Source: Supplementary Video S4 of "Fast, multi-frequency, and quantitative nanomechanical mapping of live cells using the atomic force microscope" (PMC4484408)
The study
The authors develop a faster atomic force microscopy (AFM) method, using mean cantilever deflection as feedback, to map mechanical properties of live cells in culture medium, and apply it to human breast cancer cells when the kinase Syk is inhibited.

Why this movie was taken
It follows a live MDA-MB-231 cell expressing Syk-AQL-EGFP, a Syk mutant uniquely sensitive to the inhibitor 1-NM-PP1 (5 µM), with scans at 90 s intervals following inhibitor addition. This is not fluorescence: each image is a scan by a vibrating tip, and colour codes a calculated value, by file order and supplement the mean indentation of the tip into the cell (Sneddon cone model). Companion movies show the raw signals and the storage and loss moduli. No colour bar, clock or scale is printed, so which map is shown cannot be confirmed from the frames. About 16 distinct maps are held over many video frames; whether the first precedes the inhibitor is not stated.

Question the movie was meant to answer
Does the map of local indentation change over time after Syk inhibition, and if so where and how quickly?

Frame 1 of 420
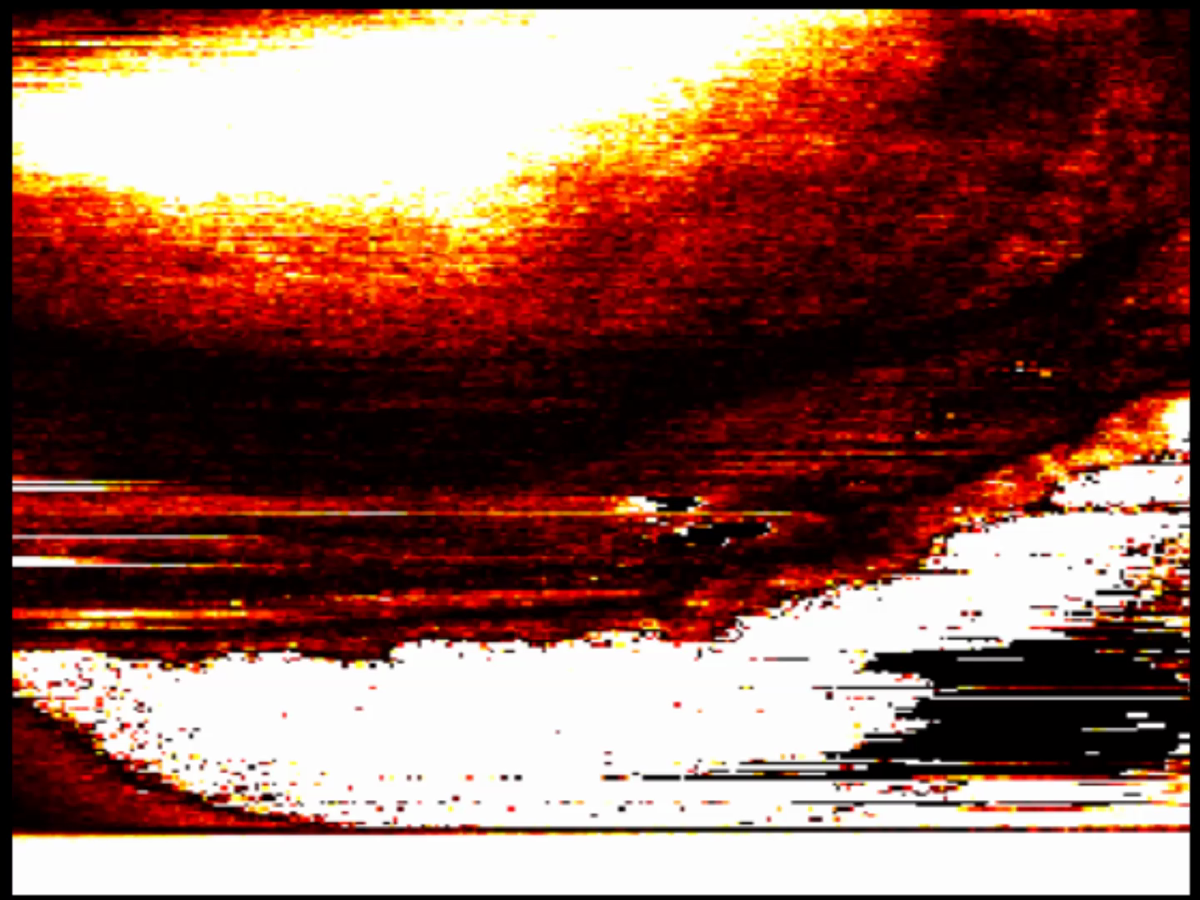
The living system is an adherent MDA-MB-231 breast cancer cell, whose resistance to a probing tip comes mainly from its actin cortex, myosin tension and anchorage to the dish. This line lacks native Syk [PMC6966528], so the cell carries Syk-AQL, which 1-NM-PP1 can block selectively. In related work, switching Syk on in these cells raised their apparent stiffness [PMC5431511], so losing the kinase activity might be expected to soften the cell. The experiment asks whether, and where, that happens.

The map behaves as an elastic modulus, despite its listing as indentation. It saturates on rigid dish, where a tip cannot sink in, while the companion map listed as loss modulus falls to zero there and is this map's inverse within the cell. Multiplied by the square of that companion, it follows the tip's mean load, as a conical tip requires if this is stiffness and the companion is indentation.

Read as stiffness, the cell is already uneven. One broad region of the body is very stiff, probably a tensed cortex or actin cap near the nucleus. A graded zone leads to a soft, deeply indented belt, with patchy values out to the ragged margin. The near-zero patch beyond the margin is probably lost tip contact; the low-value patch past the dish could be a neighbour. Streaks suggest unstable contact. This is a starting state, not a response.

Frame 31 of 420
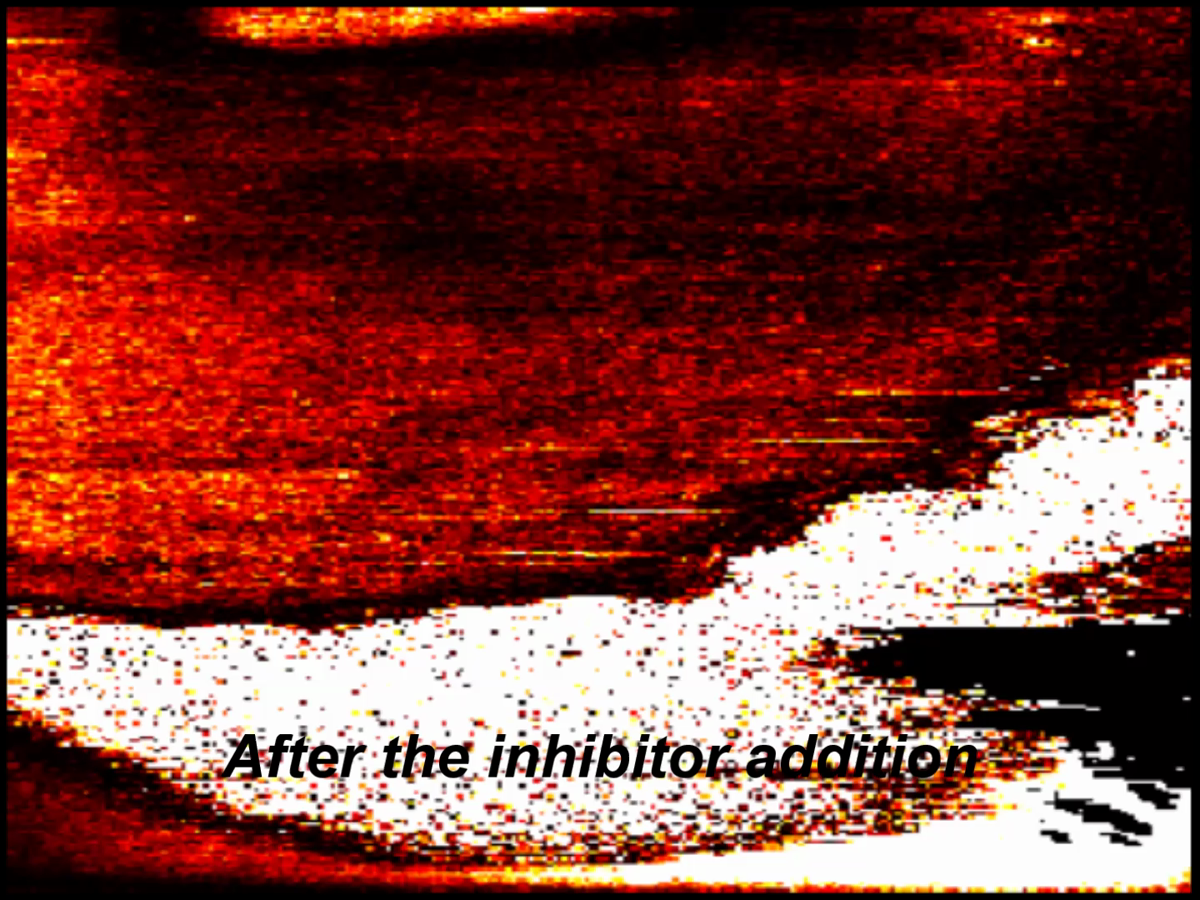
The cell body has softened sharply, and its mechanical pattern is partly inverted. The broad stiff region is gone from most of the body, leaving only a small stiff patch at the edge of the scan, and the companion indentation map rises there about fourfold if its scale is linear. The formerly soft belt toward the margin now resists more, and the tip sinks less than half as far. The margin has also pulled back slightly, while the neighbour's edge recedes a little the other way, which argues against simple drift of the whole field.

The caption places this map after 1-NM-PP1, so the first map was probably the pre-drug baseline.

Blocking Syk-AQL may have released cortical tension over the body while actin or myosin pull shifted toward the periphery. Body softening fits the opposite effect of Syk expression, which stiffens these cells in other work [PMC5431511]. The opposite change in the belt shows that the cell did not simply soften everywhere. A displaced nucleus, or altered instrument settings or tip contact when the drug was added, could contribute. With one map on each side and no clock, neither the drug's causal role nor the exact delay is established.

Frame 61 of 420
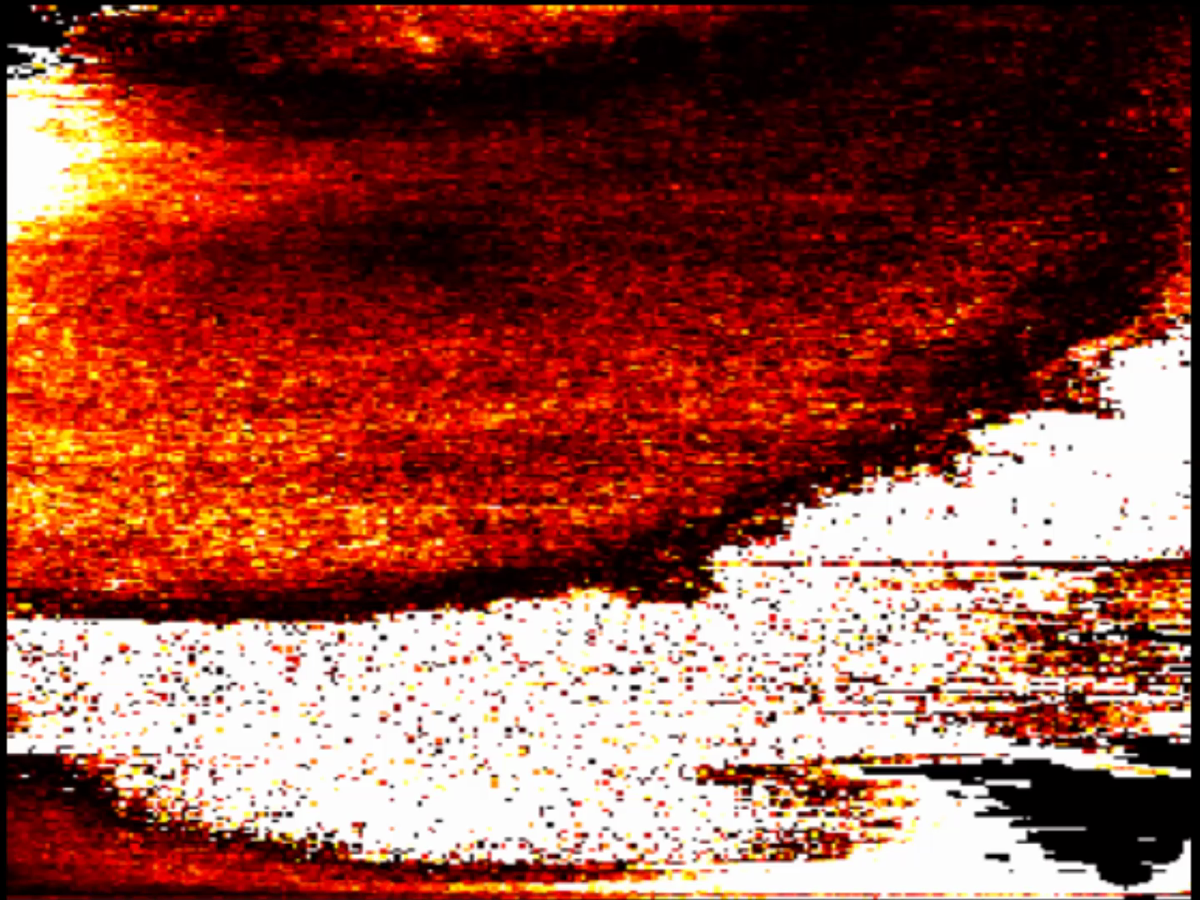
The cell keeps its softened body into the next map, probably one scan on (about 90 s), so the earlier shift is unlikely to be a single bad scan. The tip still sinks deeply through much of the body, while the belt behind the margin stiffens somewhat more. A narrow soft rim persists at the edge, although the tip also pushes harder as it climbs there, so part of its deep indentation may be load rather than weakness.

The cell also gains a very stiff patch at one side of the body, grading into intermediate values, while the stiff patch at the scan edge weakens. This could be a locally tensed cortex or a stiff structure moving into the scan, but mixed extremes at the adjacent corner mean that unreliable contact is possible.

The ragged part of the margin retreats slightly while its smoother part stays put. The neighbour's edge withdraws locally in the opposite direction, arguing against uniform drift. Weaker adhesion or altered actomyosin pull after Syk-AQL inhibition could explain this, but so could ordinary edge dynamics.

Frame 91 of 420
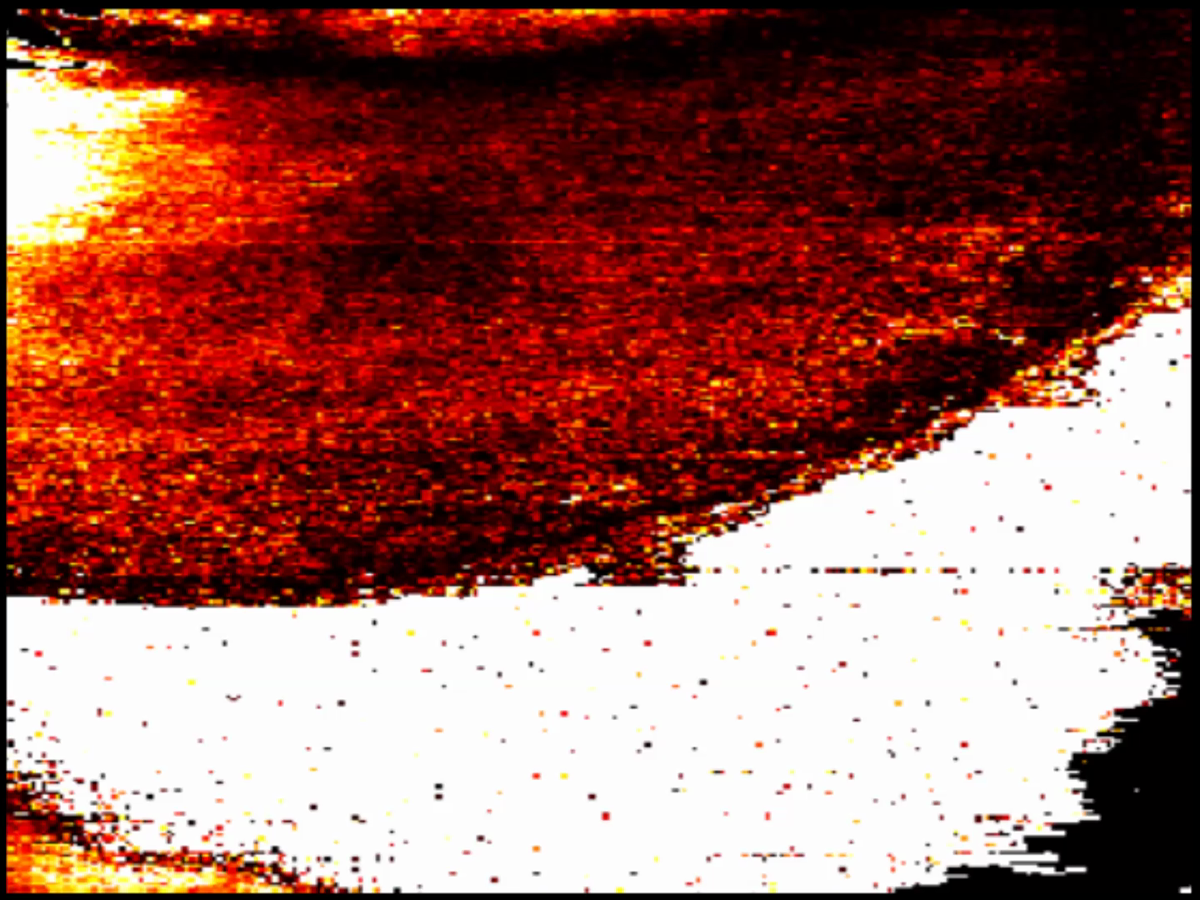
The cell's newly stiffened belt is softening again. The modulus behind the margin roughly halves and the tip sinks further there, so the post-inhibitor stiffening of that zone looks transient, at least at this point, whereas the body stays soft. The soft rim blends into the belt, and scattered high values line parts of the edge. If Syk-AQL loss first shifted actomyosin pull toward the periphery, that pull may now be relaxing, but neither protein is labelled.

The margin retracts along most of its length, now including its smooth part, and the neighbour withdraws further the other way, widening the gap between them. The neighbour reads stiffer while this cell's belt reads softer, so a uniform calibration shift cannot explain both. Still, values over the dish changed too, so part of the difference may be tip contact.

The stiff side patch persists and spreads slightly inward, so it is unlikely to be a one-off failed reading; a tensed or thicker structure there remains possible.

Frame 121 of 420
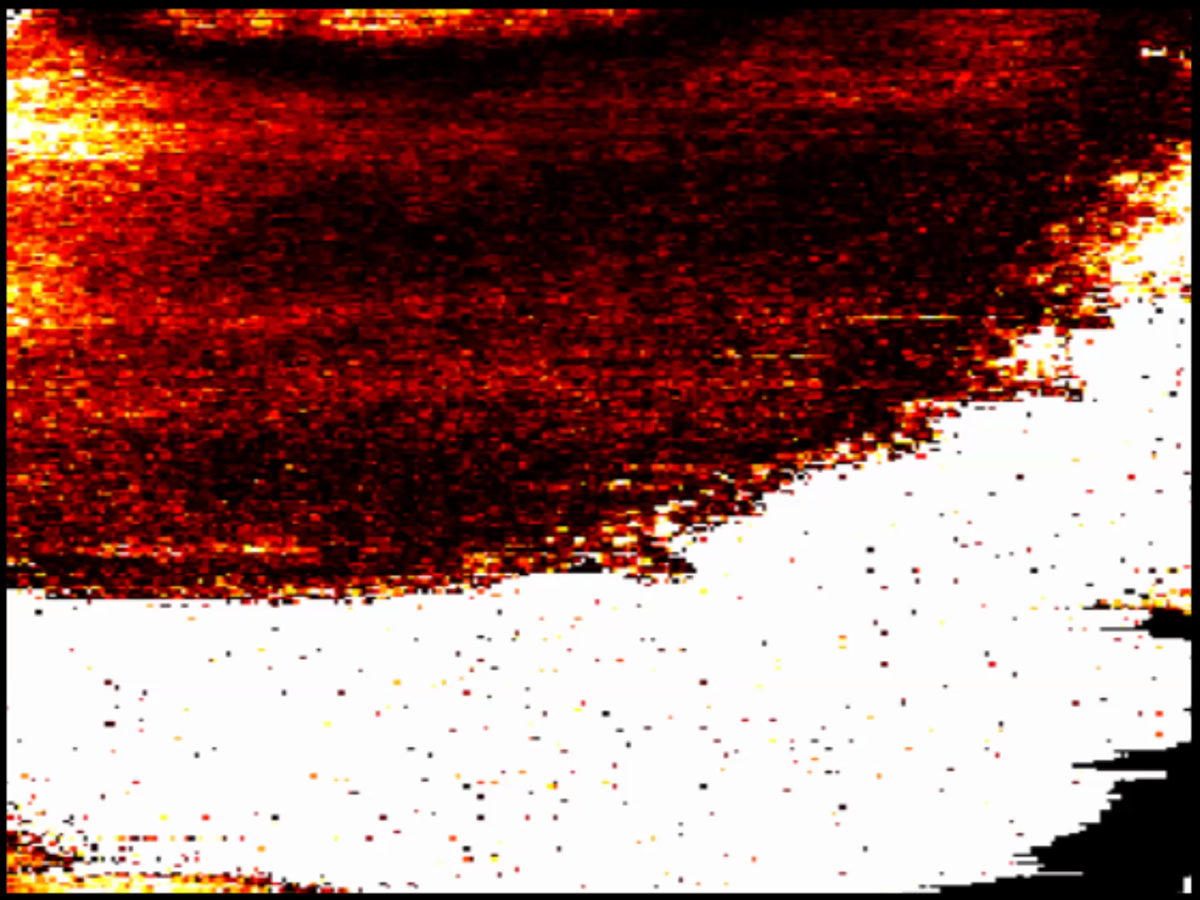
The cell's softening spreads inward from its edge. The tip now sinks further through the belt and much of the body, and the belt is nearly as soft as in the first map, so its early stiffening has been undone. The stiff patch at the side of the body shrinks to graded values, which suggests that the tension there is also easing.

At the ragged flank the soft zone pulls back, and its thin high-value fringe broadens into a patchy strip, while the outer limit of the cell retreats only slightly, about as little as the smooth margin does. A thin sheet on a rigid dish reads stiff because the tip feels the dish through it, so this fringe is probably lamella that has thinned as its contents drew inward. However, it mixes extremes like those on bare dish, so unstable contact at a steep or lifting edge could also produce it. The neighbour recedes a little further, again arguing against simple drift.

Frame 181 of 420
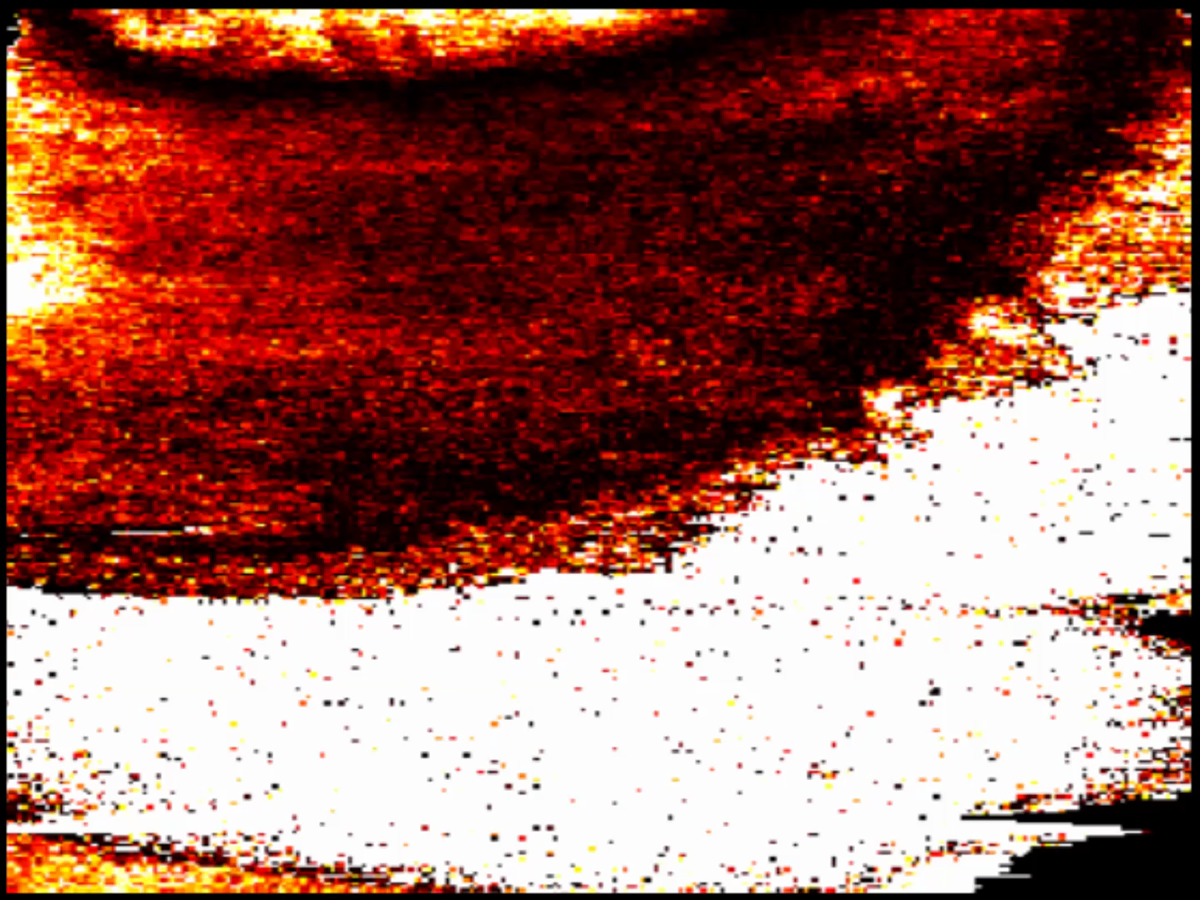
The cell stiffens again at one side of its body, partly reversing its recent softening. The side patch stiffens over two successive maps, and by the second the stiff patch beyond the soft arc at the scan edge enlarges, while the main body fluctuates slightly and stays soft. Local cortical tension is therefore probably fluctuating rather than settling into a steady post-inhibitor state.

At the ragged flank the soft zone withdraws inward, but the outer limit of measurable material stays roughly in place, and the patchy fringe between them widens. A similar, narrower fringe thickens along the smooth margin. The thick, compliant part of the cell may be pulling back while a thin sheet stays attached outside it and reads stiffer because of the dish below. Redistributed cytoplasm or weakened actin support could do this after Syk-AQL inhibition, though poor tip contact at a thin edge remains possible.

The neighbour advances, then partly withdraws, so edge motion alone is not evidence for a drug effect.

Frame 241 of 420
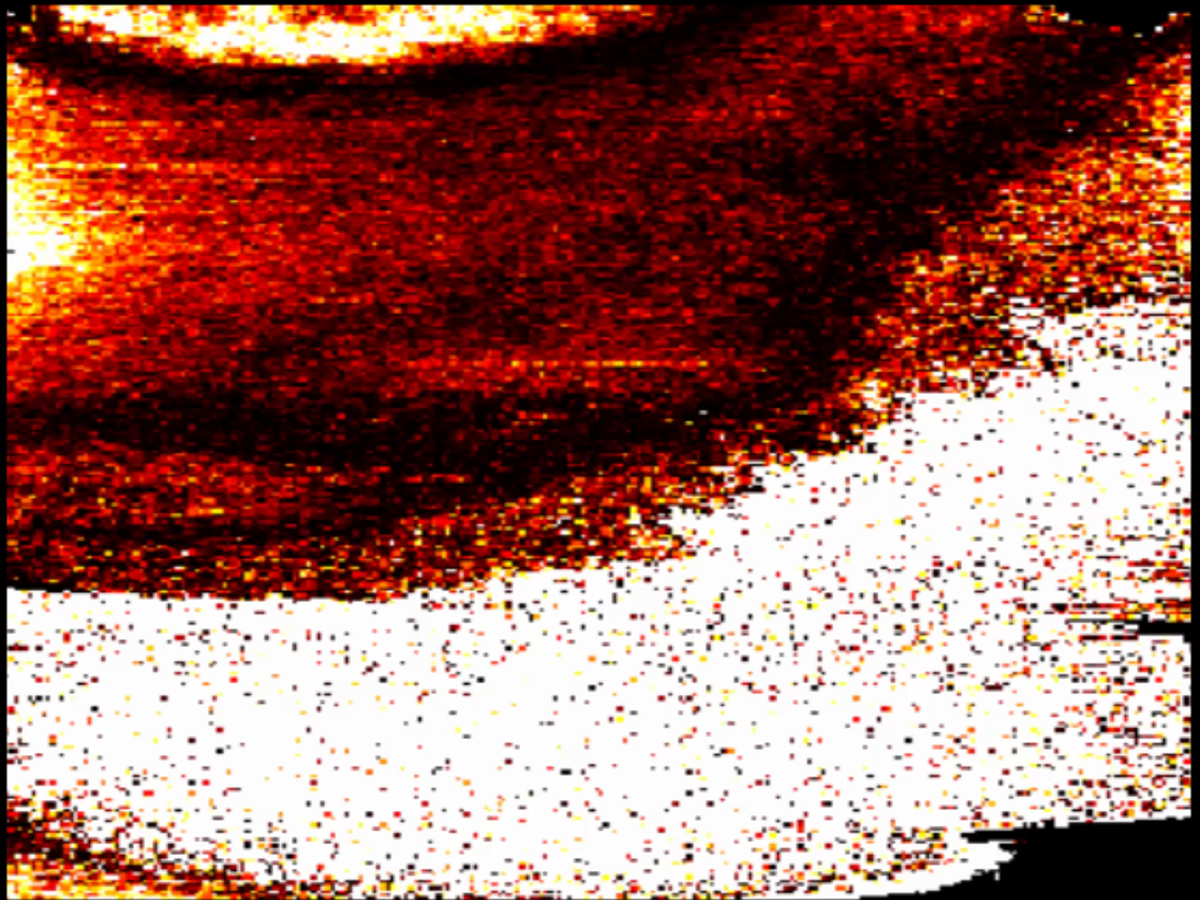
The cell forms a distinctly soft band inside its lamella, roughly parallel to the edge. The body first stiffens slightly, then partly softens again. By the second map the softest zone has shifted inward from near the smooth margin by about 8% of the field and deepened, joining the soft zone at the ragged flank and leaving a less yielding strip outside it. This is probably a stretch where cytoskeletal support is thinning or the sheet is poorly held from below. In the companion deflection map, fibre-like ridges converge at the flank while smooth patches with few fibres lie in the lamella, so actin may be gathering into bundles and leaving bare sheet between them. A change in slope or thickness could look the same.

At the ragged flank the soft zone withdraws further and the graded fringe widens, while the outer limit of measurable material barely moves. This supports internal retraction over detachment: the edge probably stays attached as the thicker part pulls back. The neighbour again advances then recedes, and readings over bare dish grow noisier, so thin-edge values remain uncertain, as does Syk-AQL's role.

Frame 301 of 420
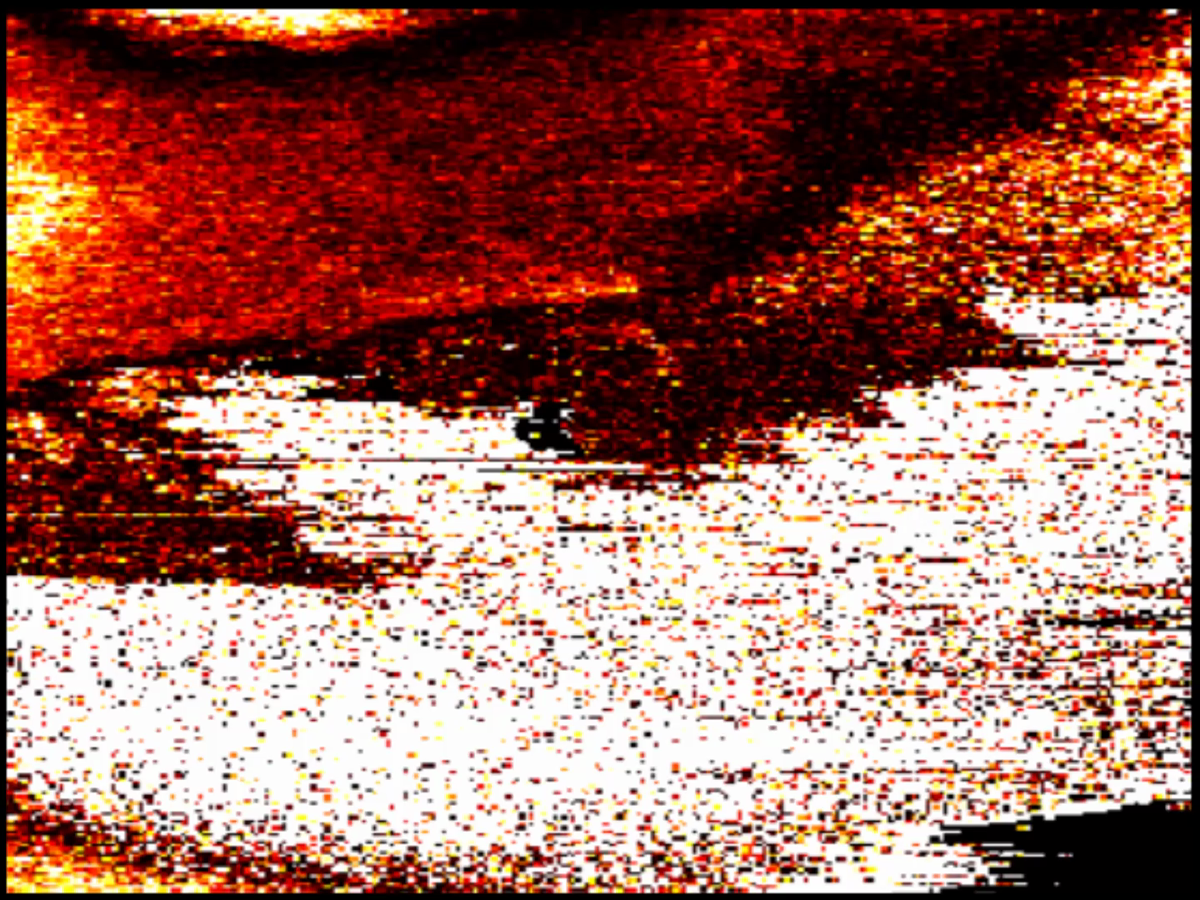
The cell is losing a section of its thin periphery while the body pulls up behind a sharp boundary. The hole opens within the soft band inside the lamella, where the sheet was weakest one map earlier, and the tip now reads rigid dish through it. Strands of measurable material still bridge its outer side. By the next map those strands have broken and the gap reaches the open dish, separating the remaining periphery into two lobes.

The body's boundary lies well inward of the former soft band as the gap first appears, sharpening into a thin low-modulus line, then mostly holds still while the gap roughly doubles. The companion deflection map shows a raised ridge along this line and fibres fanning across one lobe, so actomyosin bundles may be pulling there. The line's softness may partly reflect heavier load on a steep wall. Tension from such bundles could have torn a sheet that had lost internal support.

Weakened adhesion or altered tension after Syk-AQL inhibition could contribute, but so could tearing by the scanning tip; streaks cross the gap. The near-zero spot beside it has the high amplitude and phase seen where the tip loses contact, so it may be a loose flap too soft to measure.

